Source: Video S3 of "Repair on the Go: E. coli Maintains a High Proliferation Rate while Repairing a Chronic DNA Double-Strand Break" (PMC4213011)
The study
The authors put a 246 bp interrupted palindrome (PAL) into the lacZ locus of the E. coli chromosome. During replication it can form a hairpin, which the SbcCD nuclease cuts, giving one repairable double-strand break per replication cycle. They test what this repeated break does to growth, viability, the SOS response, mutagenesis and cell division.

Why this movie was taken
It is one of four time-lapse movies covering the combinations of palindrome present or absent and SbcCD present or absent. Here the cells carry the palindrome but lack SbcCD (PAL+ SbcCD−; presumably the sbcDC deletion strain), so the palindrome should not be cut: a control for the break. Single greyscale transmitted-light panel (it looks like phase contrast), with no fluorescent marker mentioned. The first frame shows two separate rod-shaped cells. The frame interval, total duration and scale are not given in the available text, and no clock or scale bar is visible.

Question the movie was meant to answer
How do individual cells with the palindrome but without SbcCD grow, elongate and divide over time, for comparison with the other three strains?

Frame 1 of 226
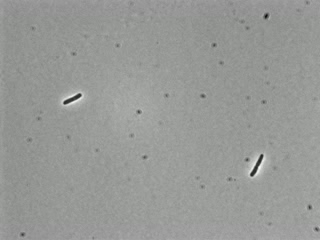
Two isolated *E. coli* rods, each the potential founder of a microcolony, are at the start of the recording, and both appear intact and of ordinary rod shape. An *E. coli* cell lengthens by inserting new peptidoglycan along its side wall, guided by MreB, while it copies and segregates its chromosome. FtsZ then assembles at midcell, kept there by the Min system and nucleoid occlusion, and builds the septum that splits the rod in two.

DNA damage can delay that last step. Under strong SOS induction, RecA filaments on single-stranded DNA trigger LexA self-cleavage, and the induced inhibitor SulA (SfiA) blocks FtsZ. A single repairable break at this palindrome acts more mildly: in other work, cells that cut it were born about 18% longer, without needing SulA and without growing more slowly (PMC6959608). The cells here carry the lacZ palindrome but lack SbcCD, so any hairpin formed during replication should escape cutting. The movie therefore tests whether the uncut palindrome alone disturbs growth or division, and cell length at division matters more than whether cells divide at all.

The longer cell narrows slightly near its middle, with a faint bend there, so it is probably already constricting and late in its cycle. The other is somewhat shorter and shows no clear constriction, which suggests an earlier stage. Neither is filamentous, but phase contrast shows neither DNA nor SulA, and one frame cannot establish growth or viability.

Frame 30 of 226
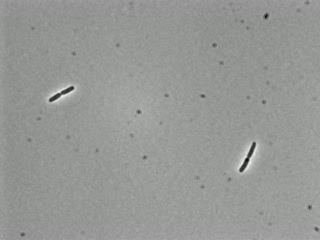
Both founders keep growing and divide on schedule, so the uncut palindrome is not visibly blocking division. The shorter rod gains about 40% in length and the longer one about a third, which would give doubling times of roughly 60 and 70 frames if growth is exponential.

The longer cell's constriction deepens first, confirming that it was already dividing. The shorter cell pinches only later, faintly by about frame 20, then sharply by frame 30, when it looks like two nearly equal daughters joined end to end. The FtsZ ring has therefore probably recruited septal synthesis by FtsW and FtsI at midcell, with the Min system keeping it off the poles. Elongation continues during constriction, so wall synthesis is running at both the sides and the septum.

Both pairs stay end to end, and phase contrast cannot show whether their cytoplasms have separated. The dark spot at the longer pair's junction is a fixed speck the cell drifted over, not an inclusion. This timely septation argues against strong SulA inhibition, though SOS is not measured here.

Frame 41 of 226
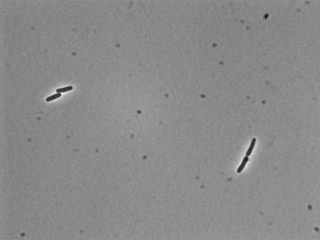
The later-constricting founder is the first whose daughters visibly come apart: they begin sliding alongside each other. They stay joined end to end through frame 38. At frame 39 the new poles are abruptly offset, and by frame 41 they overlap while one daughter has tilted. Such slippage means the wall link has been cut or is very weak, so these are now almost certainly two separate cells. In *E. coli*, amidases activated by EnvC and NlpD split septal peptidoglycan, while Tol-Pal helps draw in the outer membrane. Continued elongation probably pushes the new poles together until the weakened joint gives way sideways; in other work, stronger adhesion at the outer, older poles makes sister rods grow toward each other and buckle in this way (PMC5856753).

The other pair remains end to end despite its earlier constriction, so visible pinching does not predict when sisters slip apart. Both pairs keep lengthening, by roughly 10–17%, close to the earlier pace. None of the four daughters shows a clear new constriction or filamentation, so growth and division still look undisturbed.

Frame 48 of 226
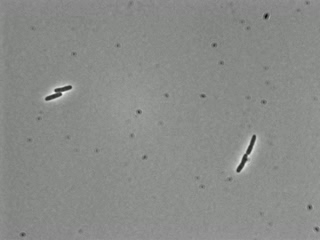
The separated sisters settle into side-by-side growth, the first step from a chain toward a two-dimensional microcolony. Their outer poles barely move while the overlap between their new poles nearly doubles, and the rods turn more nearly parallel. Elongation is therefore being taken up by sliding past each other. Drag or adhesion at the outer ends probably resists outward pushing, while weak cell-cell attraction may help align the flanks.

The other pair is still joined at its poles and lengthens by about 8%, mostly extending outward. Its junction now looks slightly kinked and offset, so the remaining wall link may be weakening, but the sisters have not slid past each other. Its lower daughter seems to narrow near midcell. This could be an early new constriction, but the fixed speck beside it makes that uncertain.

This growth matches the earlier estimate of roughly 60 frames per doubling, so the uncut palindrome still causes no visible slowdown or filamentation.

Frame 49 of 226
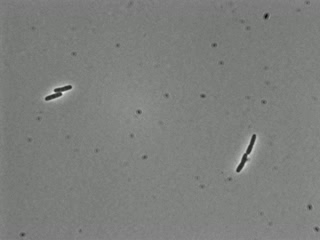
Over this single frame the four daughters do not visibly change. At a doubling time of about 60 frames, each rod should lengthen by only about 1%, too little to resolve here, so the stillness does not mean growth has paused. The separated sisters keep their side-by-side overlap, and the other pair remains attached at its slightly offset junction.

The lower daughter of the attached pair still shows its waist near midcell, just beyond the fixed speck. Its persistence makes a one-frame fluctuation less likely, and its position is where the Min system and nucleoid occlusion would allow an FtsZ ring to form. An early constriction is therefore plausible, but the waist has not deepened, and the speck could still be distorting the outline or bending the cell. Only progressive narrowing would confirm a second round of division. Nothing here suggests a division block from the uncut palindrome.

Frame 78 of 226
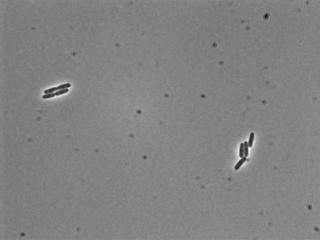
All four daughters go through a second round of division, giving two four-cell clusters. The waist noted in the attached pair was a true constriction: both of its daughters are pinched at midcell by frame 54. The other lineage follows roughly 20 frames later, with clear constrictions in both sisters by frame 78. Sisters therefore divide nearly together, and the founders' offset persists, probably because sisters inherit similar size and replication timing.

The attached pair also slips apart at its old junction, at about frames 51–52. Its two inner granddaughters slide past each other until they lie flank to flank, while the outer cells remain near their ends and the lower one tilts. Elongation again probably drives this, now making the chain more compact.

Total cell length rises by about 40–50%, so doubling takes roughly 50–60 frames, with no slowing. Even, midcell division in every cell argues against sustained SulA inhibition. It does not by itself show that the palindrome stays uncut, since neither DNA nor SOS is seen here.

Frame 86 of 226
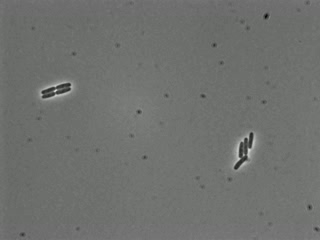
The later-dividing lineage comes close to finishing its second division: the midcell septum in each of its two rods deepens into a clear notch, the upper rod's most visibly by about frame 82, so the two rods now look like four cells. The septal wall machinery has probably nearly closed or sealed the cells, though phase contrast cannot confirm separate cytoplasms. These sisters stay end to end, and the two pairs, previously staggered, become flush. Both pairs lengthen by about 13%, but each extends mainly at the end where it lagged. Contact between flanks may help bring them into register, making a compact two-by-two block.

In the other lineage, one inner cell lengthens and slides farther alongside the outer upper cell, roughly doubling their overlap. The outer pole of that upper cell hardly moves, so growth is again stacking cells sideways. The obliquely placed lower cell also lengthens, without a convincing new constriction.

Growth is at or slightly above the earlier pace, and no cell is filamentous, so the uncut palindrome still causes no visible division delay.

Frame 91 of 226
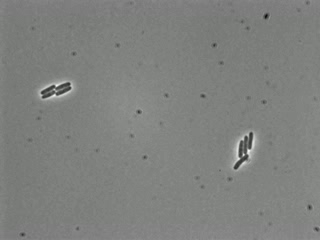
The later-dividing lineage begins to break its end-to-end links: both sister pairs buckle at their newest septa at almost the same time. By about frame 88 the inner poles are shifting sideways, and by frame 89 all four rods are tilted more steeply and the sisters' poles are clearly offset. Little changes afterward. The outer ends hardly spread, so growth along the chain is probably being relieved by sideways slip, as it was at the first separation. Amidases have probably cut enough septal peptidoglycan for the joints to yield, though a flexible remnant could still connect the sisters. Both rows buckle in the same direction, which suggests that flank contact couples them mechanically.

In the other lineage, the side-by-side cells lengthen slightly and overlap more. The oblique cell bends a little, but no cell shows a convincing new constriction. The slip comes roughly 10 frames after clear constriction, much as in the previous cycle, so the uncut palindrome still causes no visible delay in separation.

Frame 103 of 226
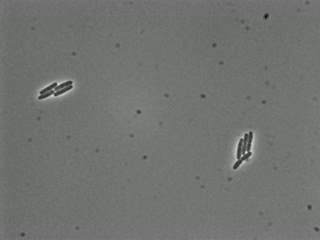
The earlier-dividing lineage enters its third round of division. Its oblique cell forms a waist near midcell by about frame 99, which deepens into a sharp notch by frame 103, leaving two nearly equal halves. The outermost upright cell also becomes notched, slightly toward its inner end. The middle cell shows a fainter indentation, and the remaining upright cell has no convincing one yet. FtsZ-directed septal synthesis is therefore probably under way in at least two cells, with modest timing scatter among these cousins. Their previous constrictions were clear around frame 54, so the cycle takes roughly 45–50 frames.

The other lineage only elongates, as its later second division predicts. Each rod gains about 20%, and the sisters' inner poles slip farther past one another while the cluster's outer ends spread slightly. This confirms that their joints had yielded.

Growth is at least as fast as before, and division recurs at ordinary cell lengths, so repeated replication of the uncut palindrome causes no visible cumulative division delay.

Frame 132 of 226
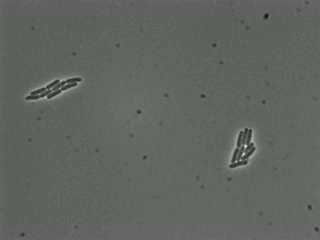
Both lineages complete a third round of constriction, taking each founder to eight cell bodies with none arrested, lysed or filamentous. In the earlier lineage the outermost and middle upright cells resolve into clear halves by about frame 113, and the last upright cell follows by about frame 122. The other lineage pinches in all four cells at roughly frames 122–127. Its previous constrictions were clear near frame 78, so its cycle is also about 45–50 frames, and the founders' offset persists. Total length rises by roughly half, with no slowing.

The clusters take up this growth differently. The oblique sisters hinge apart at their septum from about frame 108: one swings up beside its cousins while the other turns across the base, making the cluster compact. Local crowding probably supplies the torque once the wall link weakens. The other cluster lengthens mainly along its axis, and its end cells begin to tilt, suggesting that its newest joints are loosening.

Recurrent, nearly equal division in every cell further weakens the case for sustained SulA inhibition.

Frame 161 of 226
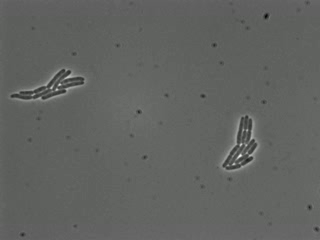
The earlier lineage enters its fourth round of division while the later one is still mostly elongating, so the founders' offset persists. In the earlier lineage, two of the three upper cells become clearly notched at midcell, the middle one by about frame 151 and the outer one by about frame 158. The outer oblique cell and the basal cell, sisters from the frame 103 division, split within a few frames of each other, at about frames 155 and 158. This puts their cycle at roughly 50-55 frames, slightly longer than before but within the accuracy of judging constriction by eye. The other cells show at most faint waists, a modest loss of synchrony that may reflect unequal birth lengths.

In the other lineage, rods lengthen by about half and one cell has visibly pinched. Its newest joints had indeed weakened: two central cells swing outward together from about frame 135, forking the chain as growth outruns the space along its axis.

The longest rods are near division length rather than filamentous, so an uncut palindrome still causes no visible division block.

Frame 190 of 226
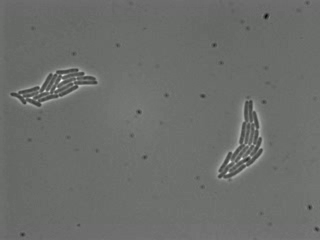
Both lineages finish their fourth round of division, so each founder now has about 16 descendants. The earlier lineage completes its remaining midcell constrictions by about frames 163-171, and the later lineage resolves most of its septa over roughly frames 165-175. That again puts the later lineage's cycle near 45-50 frames. The newborn rods then lengthen by roughly 40%, with no slowing, lysis or filament, and none shows a convincing fifth constriction yet.

Growth also reshapes both clusters as young joints yield. In the later lineage, the outer halves of the two forked cells fold over at their new septa by frame 171, lining up with neighbouring rods; another cell later swings upright, and the tip cells splay apart by frame 190. In the earlier lineage, sisters slip past one another and the gap beside the basal cells narrows. Two of the three terminal rods stay level, but the outer flank rod, born about 15–20% shorter than they were, tilts away and falls behind as they extend past it.

Four rounds without a division block fit little SulA inhibition. They are compatible with an uncut palindrome but do not prove it, as neither is measured directly.

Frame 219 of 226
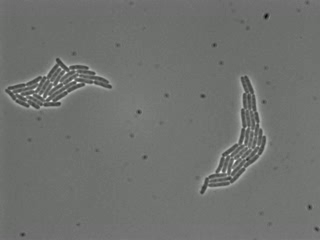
Both lineages go through a fifth round of division, bringing each founder to roughly 32 descendants. In the earlier lineage, midcell notches appear across whole neighbouring rows by about frames 195-205. One long flank cell divides only by about frame 214, so it was late rather than filamentous. The later lineage resolves most of its septa over roughly frames 205-219. Both cycles are about 40-50 frames, no slower than before, and the founders' offset, though blurred, persists.

Growing rows also buckle at their new septa. Near the base of the earlier lineage, neighbouring rods turn together from about frame 209, making a zigzag while the tip cell swings outward; the opposite end mostly extends in register. In the later lineage, the topmost cell's inner half pivots out across its neighbours. Axial growth probably compresses the rows until young joints yield, with flank contact coordinating the turn.

Five rounds without visible lysis or a division block again fit an uncut palindrome, though cutting and SOS remain unmeasured.

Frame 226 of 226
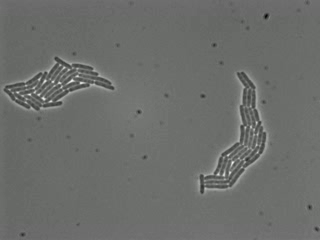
Both microcolonies are still growing as the recording ends, with most rods elongating between their fifth and sixth divisions. The rods gain roughly 10%, in line with the earlier pace. On the outer flank of the earlier lineage, a few lagging cells become clearly notched, including one that still looked like a single long rod at frame 219. These cells were therefore late rather than arrested.

Young joints keep yielding under axial growth. The basal tip cell of the earlier lineage swings round until, by about frame 223, it lies across the ends of the three rods behind it, and then it stays there. Those rods probably push it round as they lengthen. At the opposite end, the terminal pair tilts outward together, and in the later lineage the topmost cell rotates flatter across its neighbours.

Across five rounds, no cell visibly lyses or forms a filament, so the uncut palindrome alone causes no evident division block. Weak or transient SOS induction cannot be excluded, and the comparison still needs the SbcCD+ strain.

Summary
Two *E. coli* founders carrying the palindrome but lacking SbcCD grow by repeated elongation and midcell division into two microcolonies of about 32 cells each. *E. coli* rods insert wall along their sides, then FtsZ directs septum building at midcell, positioned by the Min system and nucleoid occlusion. Without SbcCD, replication hairpins should escape cutting, so there should be no repair-linked delay in completing division.

Both founders constrict by frame 30. Further rounds become clear near frames 54, 99–122, 151–171 and 195–214 in the earlier lineage, and near 78, 122–127, 165–175 and 205–219 in the later one. Growth speeds up: colony area doubles in about 54 frames at first and about 41 later, and the later lineage's division rounds draw closer, from about 53 to about 42 frames apart.

Sisters first stay end to end, then slip apart as amidases probably weaken the septal wall (frames 38–52, 88–91). Growth along the rows later makes young joints fold or pivot (135–171, 209–226), so the clusters become bent, layered rows. By frame 226 most rods are elongating again.

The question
The movie answers the question clearly for visible growth, elongation and division in this strain. Cells lengthen steadily and divide near midcell, in five rounds (frames 30, 54–78, 99–127, 151–175, 195–219). No cell visibly lyses or becomes filamentous, and long rods that lag still divide (frames 214 and 226). The uncut palindrome therefore causes no evident division block.

The companion movies show why length matters more than the mere fact of division. Where SbcCD can cut the palindrome, colony area doubles just as fast per frame (about 45–47 frames overall, against 44–46 here), but single rods reach about one and a half times the longest seen here, and a colony has only about half as many cells near frame 206. In other work, cells repairing this break lengthen without SulA and without growing more slowly, while all three uncut control strains, including this one, look alike (PMC6959608). The palindrome-free SbcCD− cells here divide at shorter lengths but also grow more slowly (about 51 frames), so their smaller size cannot be assigned to lacking the palindrome.

Real cycle times cannot be given without the frame interval, comparing movies by frame assumes a shared interval, and two founders per strain are a small sample. Hairpin formation, cutting and SOS are not visible.

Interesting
1. The clusters stay elongated, with rows bending together at young septa. Stronger adhesion at old poles, which makes sisters push toward each other and buckle in other *E. coli* (PMC5856753), plus incomplete wall separation and flank contact, could explain this. The coordinated bending is clear; its cause here is uncertain. Membrane and wall labels, amidase or adhesin mutants, and agarose of different stiffness could test it.

2. The founders' division offset persists, blurred, through five rounds, while close relatives often divide nearly together. Inherited size or replication timing could explain this. I am fairly confident of the pattern but not its cause. Many tracked lineages with fluorescent DnaN and FtsZ would separate these explanations. The gradual speeding up appears in all four movies, so it probably reflects recovery or warming on the slide rather than the genotype.

3. A few flank cells in the earlier lineage divide late (about frames 214–226). The one dividing near frame 214 was born about 15–20% shorter than the rods beside it and divided at nearly their length, so unequal birth length explains it well; a brief replication problem at the palindrome, or mild SOS, is possible but not needed. Birth lengths for many cells, a *sulA* promoter reporter, and replication forks tracked near *lacZ* could distinguish them.

